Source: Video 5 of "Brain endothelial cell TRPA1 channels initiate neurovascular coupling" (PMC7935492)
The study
The authors isolate small vessel trees from the mouse brain, a parenchymal arteriole with its capillaries still attached, mount and pressurise them in a chamber, and apply drugs locally from a micropipette to the capillary ends. They test how stimulating capillary endothelial cells might signal to the upstream arteriole.

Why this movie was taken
It is one of a set of calcium recordings testing the response of capillaries to locally applied substances; here ATP (10 µM) is ejected onto the distal capillary ends, with no inhibitor mentioned. The preparation is from a Cdh5-GCaMP8 mouse, in which only endothelial cells express the calcium indicator GCaMP8 (shown in grey, brighter when calcium rises). Single panel, widefield epifluorescence, 20x objective, acquired at about 23 frames per second. The printed clock runs from 00:00 to 01:00, read as minutes:seconds; ATP is applied after 10 s. Scale bar 50 µm. The pipette and the distal end of the vessel are not labelled in the frames.

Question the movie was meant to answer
Does endothelial calcium change after ATP is applied locally to the capillary ends, and if so, when and where along the vessel?

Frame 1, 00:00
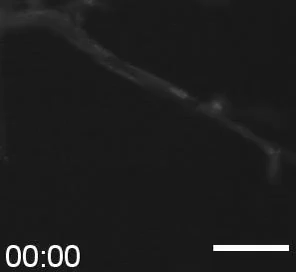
The endothelium here is a continuous tube of cells lining a small mouse brain vessel tree, and it is at rest, with ATP still 10 s away. The wider segment, roughly 15 µm across, is probably the parenchymal arteriole or its transition zone. It narrows to a branch of about 5 µm that ends in a short side arm, probably the capillary end the pipette will target. Smooth muscle and pericytes on the outside carry no indicator, so GCaMP8 reports calcium only in the endothelial cells.

In other endothelia, ATP opens P2X channels, letting calcium in, or activates P2Y receptors, which release it from the endoplasmic reticulum through IP3. The calcium rise can open potassium channels and drive nitric oxide production. Neighbouring cells, joined by gap junctions, can pass signals upstream to relax arteriolar muscle and bring blood to active neurons. The experiment asks whether ATP at the capillary ends raises calcium there, and whether any rise travels toward the arteriole.

Resting calcium appears low: the whole wall is faint, with streaks along the vessel that fit elongated endothelial cells. A patch in mid-vessel and a spot at the narrowing are brighter, perhaps from local calcium activity, but a single widefield frame cannot exclude more indicator or overlapping cells.

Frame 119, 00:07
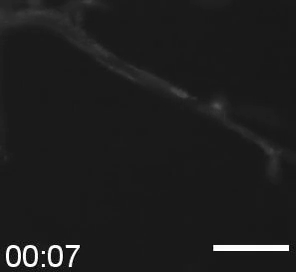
The endothelium is mostly at rest through these seven seconds, before any ATP, but it is not fully silent: the short connecting stretch beside the narrowing flickers. Its GCaMP8 signal rises by roughly half within the first second, relaxes, rises again more weakly at about 00:02 and has faded by about 00:04. The arteriole, the spot and the side arm do not follow, and no wave passes between cells. So brief and confined an event fits a small spontaneous calcium rise in one cell or part of one, through store release or channel opening; vessel movement is unlikely, because the neighbouring spot and tip hold still. The middle capillary drifts up by only about a tenth, too little to call a response.

The patch in mid-vessel and the spot at the narrowing hold their place and nearly their brightness throughout. That weakens the earlier idea of local calcium activity there; more indicator, thicker or overlapping cells, or a steadily higher resting calcium fit better. The vessel also keeps its width, so there is no sign of a spontaneous change in tone. This gives a steady baseline for most of the tree, with one restless site to keep in mind when judging a response after 10 s.

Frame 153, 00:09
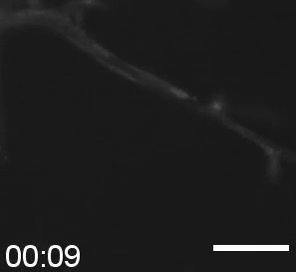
The endothelium is still at rest in the last moments before ATP: no cell along the arteriole, the narrowing or the capillary raises its calcium, and the vessel keeps its width. The brighter patch and the spot at the narrowing persist with only slight differences in GCaMP8 signal, too small to count as calcium events, so a stable cause such as more indicator or overlapping cells remains likely. The spot also sits where a very faint, out-of-focus branch seems to leave the vessel, so it may be the wall of that branch seen partly end-on.

One correction: the capillary probably forks rather than simply ending in the side arm, because a dim second arm continues beyond the junction. If so, ATP could reach endothelial cells on either arm, and a response might enter the field from beyond its edge. A later rise spreading from these distal cells would stand out against this steady baseline.

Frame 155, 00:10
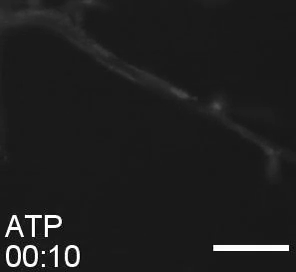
The capillary endothelium is only now meeting ATP, as the label marks the start of ejection, and no cell has visibly raised its calcium. GCaMP8 stays at baseline in both capillary arms, at the junction, through the narrowing and along the arteriole, and the vessel keeps its width. The free side arm may have shifted very slightly, perhaps nudged by fluid from the pipette, but its cells are no brighter, so this is not a calcium response.

A silent first moment does not mean the cells are insensitive. ATP must still reach them and bind its receptors. P2X channels open within milliseconds in other cells, whereas P2Y signalling through IP3 usually needs a fraction of a second to several seconds to release stored calcium. ATP could also be broken down by ectonucleotidases on the cell surface. The delay before any rise, and whether it begins in the distal arms, will help separate these possibilities.

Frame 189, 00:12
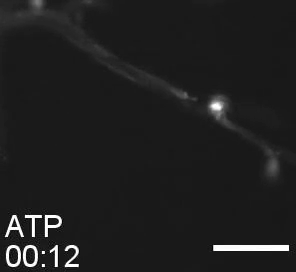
Capillary endothelium now responds to ATP: about a second after ejection starts, calcium rises in the cell or cells at the narrowing and GCaMP8 there climbs steeply to more than five times its resting level. The adjoining capillary wall brightens more weakly and almost at once, so part of that may be glow from the spot. A small branch leaving the arteriole, more than 100 µm upstream, and the end of the side arm follow about half a second later, nearly together. Most of the arteriole wall between stays near baseline, although the pointed tip of its distal patch is just beginning to brighten. The vessel keeps its width, and the side arm is pushed aside by up to about a micrometre, as expected from the jet.

The separated sites argue against one continuous wave, and fit better with ATP reaching several capillary branches, whose cells probably differ in receptors or exposure. The delay alone cannot separate P2Y release of stored calcium from slow delivery of ATP to P2X channels. In companion recordings, however, the same vessel tree barely responds when superfused with PPADS, used there as a P2X blocker, and another tree fails to respond without external calcium, so calcium entry through P2X is the better guess.

The spot's steady resting signal did not mark an inactive structure; it contains the first responders, perhaps in a branch seen end-on.

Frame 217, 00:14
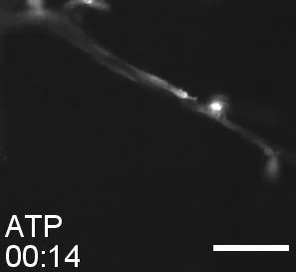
The calcium response now reaches the distal arteriole. The pointed tip starts to brighten slightly before the short connecting stretch beside the narrowing, which then climbs faster, to more than four times its resting level; the long streak just upstream follows. Its GCaMP8 signal fits one or two elongated endothelial cells. The streak begins at its tip and its upstream end and fills in between, and the upper wall then brightens further upstream by about 20 µm in a little over a second.

This upstream creep, at under 20 µm per second, fits a signal passed from cell to cell. In earlier work on such preparations, capillary calcium signals spread slowly over three to five cells through release of ATP and P2X receptors (PMC8151290); IP3 or calcium crossing gap junctions is another route. However, the tip did not wait for the connecting stretch, and drifting ATP could produce a similar sequence. A second small branch beside the upstream arteriole also brightens strongly, and the first brightens down to its junction, supporting several sites of activation. Most of the upstream arteriole wall changes only modestly.

The first responders stay high. In the capillary, the part next to the narrowing dips after its peak, whereas the distal junction and, weakly, the middle stretch begin to rise, so calcium there is still climbing. Vessel width shows no clear change.

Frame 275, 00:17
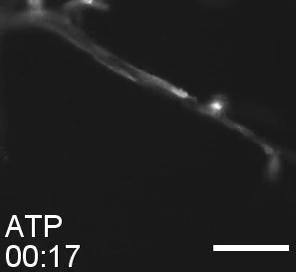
The calcium response is now recruiting both the arteriole further upstream and the middle capillary, while the first responders begin to recover. A second elongated cell along the opposite wall, its pointed end lying beside the first streak, raises its calcium within about half a second along nearly its whole length and then stays raised. Over the next two seconds the wall toward the side branches doubles its signal. The last part of that wall to respond lies midway between this cell and the side branches, which fits recruitment approaching from both ends rather than only from the capillary.

From about 00:16 the middle capillary also rises, to nearly twice its resting level, and the second capillary arm brightens by about a third. Although they lie between two early responders, the middle cells of the capillary are among the last to react. A simple front of ATP diffusing along the vessel would not predict this; cell-to-cell signalling, through released ATP and P2X receptors or through gap junctions, or low receptor density in these cells, could explain it.

The spot at the narrowing shrinks and dims, and the side arm fades, probably as calcium is pumped away while ATP receptors desensitise or stores run down. Simple bleaching is unlikely to explain this, because neighbouring cells brighten meanwhile. The arteriole shows no clear dilation, although brighter walls make its width harder to compare.

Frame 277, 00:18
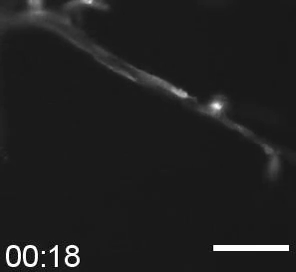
The endothelium holds its calcium response as the ATP label disappears, which probably marks the end of an ejection lasting about 8 s. The clock has just turned over and no cell has visibly changed: GCaMP8 stays high in the two elongated arteriole cells, the side branches and the spot at the narrowing, while the capillary and its side arm remain only modestly bright. No new cell is recruited, and vessel width is unchanged.

This lack of an immediate fall is expected even if ejection has stopped. ATP near the vessel still has to diffuse away or be broken down by ectonucleotidases, and endothelial cells need time to pump calcium back into stores and out across the membrane. What follows will be informative: a prompt fall everywhere would suggest the response depends on ATP still being present, whereas persistent arteriole signal would point to residual ATP, continued calcium entry or signalling that outlasts the stimulus.

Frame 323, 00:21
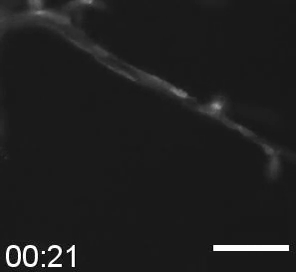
The endothelium has entered a mixed phase in the three seconds after ejection probably ended: calcium falls in the cells that responded early while it pulses again further upstream. The first responders at the narrowing lose more than half of their GCaMP8 rise, and the distal arteriole cells and their neighbour on the opposite wall lose about half. The side branches and capillary side arm also dim, as expected if ATP is clearing and pumps are removing calcium, whereas the middle capillary peaks at about 00:19 and holds its signal.

Meanwhile, the arteriole wall beside the side-branch junctions, already moderately raised, brightens further in two pulses. The first climbs in less than a second and peaks near 00:19; the second peaks near 00:20 to 00:21. Two pulses in the same stretch argue against the whole response simply tracking ATP, and fit regenerative signalling in that cell, either by store release through IP3 or by renewed entry. The adjoining branch junction pulses with it, so the side branches are as likely a source as the distal arteriole, and lingering ATP is not excluded. The arteriole shows no clear dilation.

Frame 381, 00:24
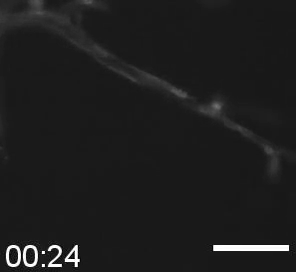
The endothelium is now recovering along the whole vessel: calcium falls in both early and late responders, and no new cell is recruited. The upstream arteriole wall beside the side branches, which pulsed only seconds ago, loses most of its GCaMP8 rise in about two to three seconds. The distal arteriole tip falls almost as fast, the streak beside it and the spot at the narrowing somewhat more slowly, while the capillary beside the narrowing and the upper side branch keep a larger share of their signal.

The upstream pulses would fit short bursts of release or entry, whereas cells that fall more slowly probably keep some drive. Pumps returning calcium to stores and out of the cells would explain the decline; bleaching may contribute but would not produce such uneven rates. The fall had already begun in the first responders before ejection ended, so it reflects receptor desensitisation or store depletion as well as ATP clearance, and the response does not appear self-sustaining. The arteriole still shows no clear dilation.

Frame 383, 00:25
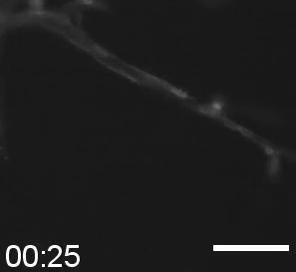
The endothelium continues its recovery with no visible new event in this interval, which is only a fraction of a second. GCaMP8 is almost unchanged in the spot at the narrowing and the distal arteriole cells, in the capillary, its side arm and the side branches. The upstream wall beside those branches stays low after its pulses, with no further calcium rise.

So short an interval cannot show a decline that takes seconds, so the steadiness here does not mean that calcium has settled. Over the preceding seconds the fall has been slower than slow unbinding of calcium from the sensor would explain, because GCaMP8 normally releases calcium within about a second. Some remaining entry or release, perhaps driven by residual ATP or by store-operated channels, which refill emptied stores in other endothelia, probably still opposes the pumps. No cell is newly recruited, and the arteriole keeps its width.

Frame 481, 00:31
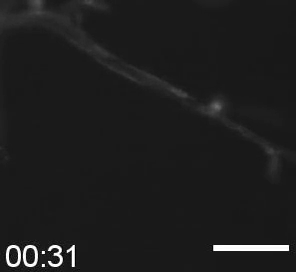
The endothelium drifts back toward rest over these six seconds, but unevenly, and one site rises again. GCaMP8 in the distal arteriole cells and the middle capillary returns to about its level before ATP, and the side arm nearly does so. Calcium is probably pumped into stores and out of the cells while release or entry dwindles; a return to the starting level shows that bleaching is small.

The short connecting stretch beside the narrowing fades until about 00:30, then brightens again near 00:31 to about twice its resting level and begins to fall. Its neighbours do not follow. This is the stretch that flickered before ATP, so the event may be its spontaneous activity resuming on top of the recovery, perhaps from a partly refilled store or a brief channel opening.

The spot at the narrowing stops falling and holds at about one and a half times its resting signal, and the upper side branch holds at about twice, so calcium probably remains raised there. The absence of a renewed wave about 13 s after ejection probably ended further supports a response that does not sustain itself. The arteriole still shows no clear dilation.

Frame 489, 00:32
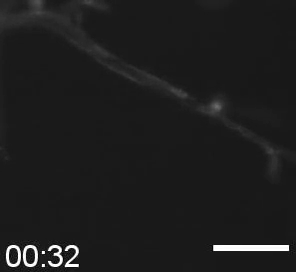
The endothelium shows no new event in this interval of about a second or less: no further cell is recruited, and the arteriole keeps its width. GCaMP8 holds nearly steady in the spot at the narrowing, the pointed end of the distal arteriole cell, the capillary with its side arm, and the side branches. The short stretch beside the narrowing goes on dimming slightly after its local rise near 00:31.

For the arteriole cells and most of the capillary, the steadiness fits cells already back at their resting level. The spot and the upper side branch remain above theirs, so pumps there probably only just outpace the remaining release or entry. About 14 s after ejection probably ended, most cells give no sign of repeated calcium oscillations; the connecting stretch, with its recent local rise, is the exception.

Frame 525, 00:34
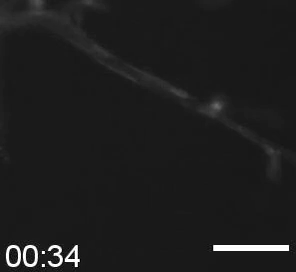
The endothelium stays in the slow tail of its recovery over these two seconds, with no wave between cells and no newly recruited cell. The short connecting stretch beside the narrowing dips and then brightens again modestly near 00:33 to 00:34, the second such rise in about three seconds. Repeated small events confined to one site fit local store release or channel openings too weak to engage the neighbours. The upper side branches fade slightly, the capillary and its side arm hold steady near rest, and the arteriole keeps its width.

The spot at the narrowing remains about one and a half times as bright as before ATP, so about 16 s after ejection probably ended it still carries a lasting calcium rise rather than its resting signal. Elsewhere calcium removal and entry seem nearly balanced. Whether stores have refilled and receptors recovered would need a second ATP pulse to test.

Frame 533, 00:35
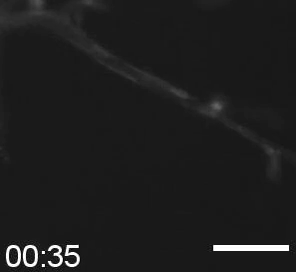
The endothelium does not visibly change over this fraction of a second: GCaMP8 holds steady in the spot at the narrowing, the connecting stretch beside it, the distal arteriole cells, the capillary with its side arm and the side branches, and the vessel keeps its width.

So brief an interval cannot show the slow decline seen over earlier seconds. It does show that no cell starts a fast calcium event at this moment, about 17 s after ejection probably ended. The uneven signal that remains has two sources. The pointed end of the distal arteriole cell is already back to its level before ATP, so its brightness reflects indicator or overlap. The spot, the connecting stretch and the upper side branch remain clearly above theirs, and so probably still carry calcium left from the response or from continuing local activity.

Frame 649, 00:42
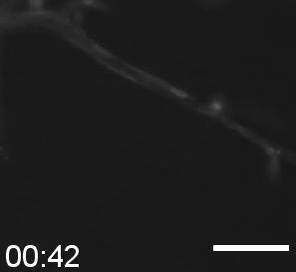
The endothelium continues its slow recovery over these seven seconds, with no wave between cells. GCaMP8 fades most clearly in the spot at the narrowing, which loses more than half of its remaining rise, and in the connecting stretch beside it, which nears its resting level; the upper side branch falls more slowly. Their neighbours, the capillary, its side arm and most of the arteriole, were already at rest and stay there. Cells at the narrowing are probably still pumping calcium out or back into stores; bleaching could add little, because regions already at rest barely dim.

The pointed end of the distal arteriole cell brightens briefly and slightly near 00:38, by about a fifth, and eases back. Nothing else follows, so this would fit a small local calcium event, though a slight shift of so fine a structure is possible.

About 24 s after ejection probably ended, the endothelium has still produced no second broad response, and the arteriole keeps its width. With no sign of dilation, this recording gives no evidence that the calcium rise relaxed the arteriolar muscle.

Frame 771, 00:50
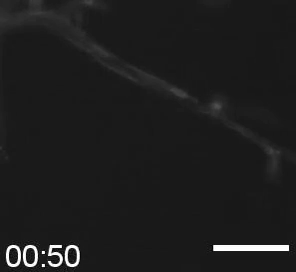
The endothelium is mostly quiet, but the short connecting stretch beside the narrowing produces another brief, local calcium rise about 28 s after ejection probably ended. Its GCaMP8 signal nearly doubles in about half a second near 00:46 and has largely faded one to two seconds later. The middle capillary and the rest of the arteriole do not follow, so no wave spreads. The thin end of the distal arteriole cell nearest the narrowing becomes slightly clearer around then and remains so, and the capillary junction brightens faintly about two seconds later, but neither is strong enough to call a recruitment.

So short and confined a rise would fit a small release from a partly refilled store, or brief calcium entry, too weak to engage neighbours. Slight vessel movement is unlikely, as the spot beside it holds its place. Because the same stretch also flickered before ATP arrived, spontaneous activity is the simpler reading, although a late effect of ATP is not excluded.

The spot at the narrowing comes back to its resting level, and the upper side branch falls to about a quarter above its own. The arteriole still shows no clear dilation.

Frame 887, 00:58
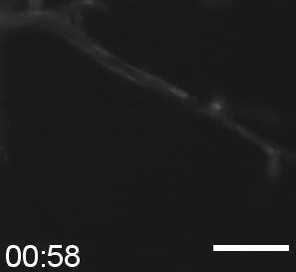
The endothelium is quiet over these last eight seconds, ending about 40 s after ejection probably stopped: no cell shows a strong calcium rise. The connecting stretch brightens only weakly and briefly near 00:55, much less than near 00:46. GCaMP8 holds nearly steady in the spot at the narrowing and the pointed end of the distal arteriole cell, while the upper side branch continues its slow fall. The thin end of the distal arteriole cell, which had become clearer around 00:46, fades by about 00:57. That would fit a small, slowly cleared calcium rise, but a slight focus change could do the same to so fine a process.

Most cells are back at their level before ATP, so the remaining unevenness was largely present from the start. Across the recording, the response starts within about a second of ATP at the narrowing, spreads over the side arm, side branches and distal arteriole within about three seconds, reaches the middle capillary last, then decays. Whether the arteriole was recruited through its endothelium or by drifting ATP remains unresolved, and it still shows no clear dilation.

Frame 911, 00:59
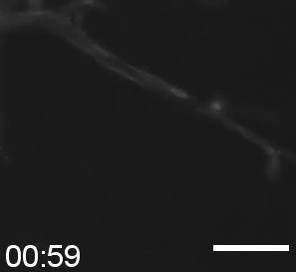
The endothelium does not visibly change over this last second or so, about 41 s after ejection probably ended. No cell clearly raises its calcium, and GCaMP8 holds steady in the spot at the narrowing, the distal arteriole cells, the capillary with its side arm and the side branches. The vessel also keeps its width. Calcium removal and entry are probably close to balance, although so short an interval cannot show whether every cell has returned to its resting level.

The thin end of the distal arteriole cell looks marginally clearer again, but the difference is within frame-to-frame variation. This weakens the earlier suggestion that its fading by 00:57 reflected a calcium rise being cleared, and makes small changes in focus or image quality more likely.

The recording therefore closes with a quiet endothelium: the broad response to ATP was transient and has not restarted, and the dilation it might have driven is not seen.

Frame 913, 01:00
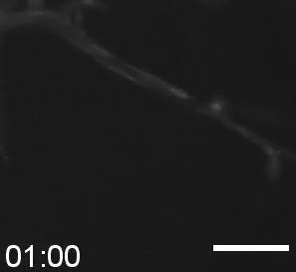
The endothelium ends the recording quiet: over this last second or less, no cell raises its calcium. GCaMP8 is unchanged in the spot at the narrowing, the distal arteriole cells, the capillary with its side arm and the side branches. About 42 s after ejection probably ended, nearly every region is within a tenth of its level before ATP, so calcium entry and removal are probably back in their resting balance.

On the question asked, endothelial calcium does rise after ATP, within about a second at the narrowing, about half a second later in the capillary side arm and the first side branch, then within about three seconds in the distal arteriole and second side branch; the middle capillary comes last. This movie alone cannot separate conduction between cells from drifting ATP. In companion recordings, PPADS nearly abolishes the response in this same tree, which points to P2 receptors, probably P2X.

The earlier remarks on missing dilation need a limit: if the arteriole had little tone to lose, or widened only slightly, this endothelial signal would not show it.

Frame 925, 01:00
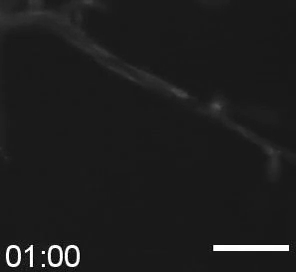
The endothelium does not visibly change over this final fraction of a second. No cell raises its calcium, GCaMP8 holds steady in the spot at the narrowing, the distal arteriole cells, the capillary with its side arm and the side branches, and the vessel keeps its width. The remaining signal, strongest at the spot and the pointed end of the distal arteriole cell, matches the pattern before ATP, so it is most likely their resting level rather than the last of the response; only the upper side branch remains a few per cent brighter. Calcium entry and release are probably again matched by pumping.

The recording therefore ends with the broad ATP response over and no sign of it restarting. Whether these cells have regained their sensitivity, with stores refilled and receptors recovered, is not tested here, and the arteriole's recruitment could still reflect either conduction between cells or drifting ATP.

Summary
The endothelium lines this vessel tree as a tube of thin, elongated cells, probably coupled by gap junctions. GCaMP8 shows calcium only in these cells. From 00:00 to 00:10 they are quiet except for small flickers in the short connecting stretch beside the narrowing. About 1 s after ATP, calcium rises steeply at the narrowing, then, about half a second later, in the capillary side arm and in a branch more than 100 µm upstream. By 00:14 the distal arteriole and a second side branch respond, and a neighbour on the opposite wall joins just after. The middle capillary rises only from about 00:16. The label disappears at 00:18. Early responders then fade, while a wall stretch beside the side branches pulses near 00:19 and again before 00:21. Most cells are near rest by about 00:31; the narrowing and upper side branch recover more slowly. The connecting stretch rises locally again, most clearly near 00:31 and 00:46. By 01:00 the pattern matches 00:00, with the upper side branch a few per cent brighter. The arteriole shows no clear dilation.

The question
The movie answers this partly. Endothelial calcium clearly rises after ATP, starting about one second after ejection begins: roughly fivefold at the narrowing and side branches, fourfold in the distal arteriole, threefold in the side arm and only twofold in the middle capillary. Companion recordings help with the cause: with PPADS, used as a P2X blocker, the same tree barely responds to ATP, and without external calcium another tree does not respond. Calcium entry through P2X is therefore more likely than store release alone, although PPADS is not perfectly selective. The side arm is pushed aside by the jet here but not in the PPADS recording, so a mechanical contribution is not fully excluded. The movie does not show whether the arteriole was recruited by conduction or by drifting ATP. In the companion dye test the cloud spares the feeding arteriole but is wider than this whole field, so ATP could reach much of it.

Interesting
First, the cells at the narrowing respond before and more strongly than the capillary side arm. They may have more purinergic receptors, or simply more exposure. I am confident of the order, less of its cause; the spot saturates the display, so its size is a lower limit. Receptor staining and a dye in the pipette would test this.

Second, the middle capillary, lying between two early responders, reacts several seconds later, after the arteriole. A simple diffusing front would not predict this. Low receptor density, or slow relay between cells, would; in earlier work, calcium signals started by TRPA1 in such trees spread slowly over three to five cells through released ATP and P2X receptors (PMC8151290). I am fairly sure of the pattern, unsure of the reason. Uniform bath ATP, then apyrase or gap-junction block, would compare these.

Third, an upstream wall, already raised, pulses twice around the time the ejection label disappears. This could be regenerative signalling fed by the side branches. Refocusing as the jet stops is less likely, since the arteriole barely shifts and the wall was never dimmer than at rest, but the timing is suggestive. My confidence is moderate. Gap-junction block, ATP-free ejection and a calcium-insensitive reference label would separate these.

